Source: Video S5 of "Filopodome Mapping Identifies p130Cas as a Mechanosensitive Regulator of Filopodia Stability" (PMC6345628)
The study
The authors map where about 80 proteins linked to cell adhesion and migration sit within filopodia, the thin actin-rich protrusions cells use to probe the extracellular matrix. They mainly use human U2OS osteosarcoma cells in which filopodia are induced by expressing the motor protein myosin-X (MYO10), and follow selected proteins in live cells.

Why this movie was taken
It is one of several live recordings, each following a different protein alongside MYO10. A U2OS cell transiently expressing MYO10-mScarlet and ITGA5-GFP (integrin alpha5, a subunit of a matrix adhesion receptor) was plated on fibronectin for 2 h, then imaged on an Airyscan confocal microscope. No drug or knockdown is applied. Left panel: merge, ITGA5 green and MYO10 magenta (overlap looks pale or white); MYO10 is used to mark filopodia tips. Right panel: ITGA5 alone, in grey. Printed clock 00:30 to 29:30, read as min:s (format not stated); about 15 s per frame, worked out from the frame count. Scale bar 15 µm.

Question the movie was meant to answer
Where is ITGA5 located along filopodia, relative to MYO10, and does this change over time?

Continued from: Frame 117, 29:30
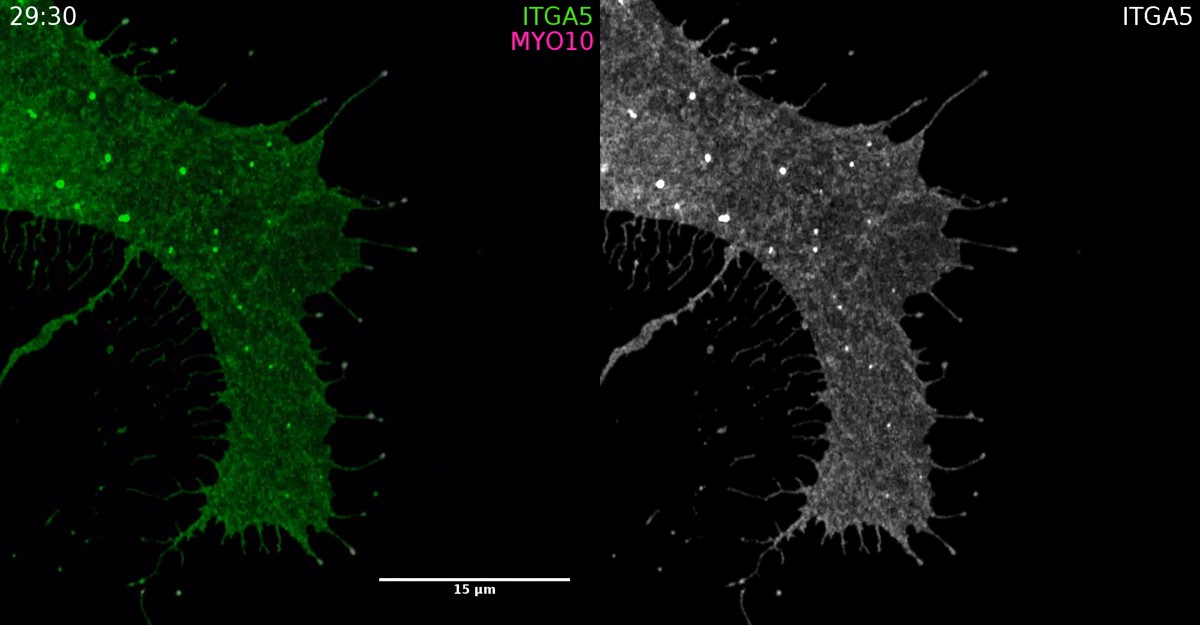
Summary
This U2OS cell probes fibronectin with filopodia. From other work, MYO10 walks along their actin toward the tip and can bind integrin β tails, while α5β1 is the main fibronectin receptor. ITGA5 covers the cell surface, lines filopodial shafts and often brightens at MYO10-marked tips.

From 00:30 to 17:45 the concave flank retreated roughly 8 µm, narrowing the lower arm to about half its width, then almost stopped. It left ITGA5-containing retraction fibres with nearly fixed ends; around 19:15–20:30 a filopodial tip and a fibre end became isolated from their shafts and stayed in place. The outer side advanced less and kept turning over: filopodia grew and shortened, and lamella filled the gaps between them, forming a smooth lobe by 14:00. That lobe scalloped by 17:45, protrusion moved to the arm by 21:30, and by 29:00 the lobe had fanned out again, with a filopodium at its corner extending in bursts. ITGA5 puncta, probably partly endosomal, came and went throughout and were numerous at the end. Actin polymerisation and actomyosin contraction probably drove the shape changes; neither was imaged.

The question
ITGA5 lies along the whole filopodial shaft and is often enriched at the tip with MYO10. About three quarters of MYO10 spots on the outer side had more ITGA5 than the nearby shaft, typically about twofold, so the movie answers the location part well. That ratio stayed near two from start to finish. Tips look dimmer late, but shafts, MYO10 and motionless spots left on the substrate faded by a third to a half too, so bleaching can explain it without a change in distribution.

Individual tips do vary on short timescales. At the corner filopodium, the ITGA5 and MYO10 spot spread out or lagged behind during fast growth (21:45–22:30, 25:15, 26:15–26:45) and was concentrated at the new tip 15–30 s later. A MYO10 tip with little ITGA5 at 21:30 lasted one frame and may only reflect movement between exposures. Enrichment occurred in growing, shortening and stationary filopodia alike. The frames cannot show whether MYO10 carries ITGA5, whether receptor exchanges at tips, or whether it is active; in fixed U2OS cells, active β1 concentrates at tips while inactive β1 lines the filopodium, and MYO10 promotes activation rather than transport (PMC8456781).

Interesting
1. The cell leaves ITGA5 behind on fibronectin. A filopodial tip lost its visible shaft at about 19:15 and remained, with MYO10, through 29:30; a retraction fibre broke by 20:30. I am confident that they persist, moderately so that they are detached. In other cells, α5β1-rich migrasomes anchor retraction fibres and are released when these break (PMC5674152), but no migrasome marker was imaged. A membrane dye, TSPAN4 and antibodies to active β1 would test continuity, identity and ligand engagement.

2. Lamella repeatedly fills in around filopodia (14:00, 21:30, 29:00), and ITGA5 streaks behind the rim at 17:45 run toward filopodial roots. Filopodia may seed adhesions that support spreading; in fibroblasts, β3-integrin filopodial adhesions mature when lamella advances and retracts over them (PMC4167701). Confidence is moderate for the sequence, low for the cause. Imaging paxillin and F-actin, or reducing filopodia by MYO10 knockdown in uninduced cells, would test it.

3. The corner tip's ITGA5–MYO10 cluster disperses or lags during bursts and re-forms afterwards. Integrin may be captured again when growth slows, as reported for MYO10 acting as a sink for β1 (PMC5651867); focus or tip movement between exposures are alternatives. Confidence is moderate for the sequence in this one filopodium. Simultaneous two-channel imaging at about 1 s, with photobleaching of the tip, would test it.

4. Large ITGA5 puncta are more conspicuous at 29:30 than at 00:30, and one may have run down the arm and back at about 0.3–0.6 µm/s. This could reflect endocytosis and recycling, but focus or light stress are alternatives; confidence is low. Faster volumetric imaging with Rab markers, surface-labelled ITGA5 and a reduced-light control would separate them.

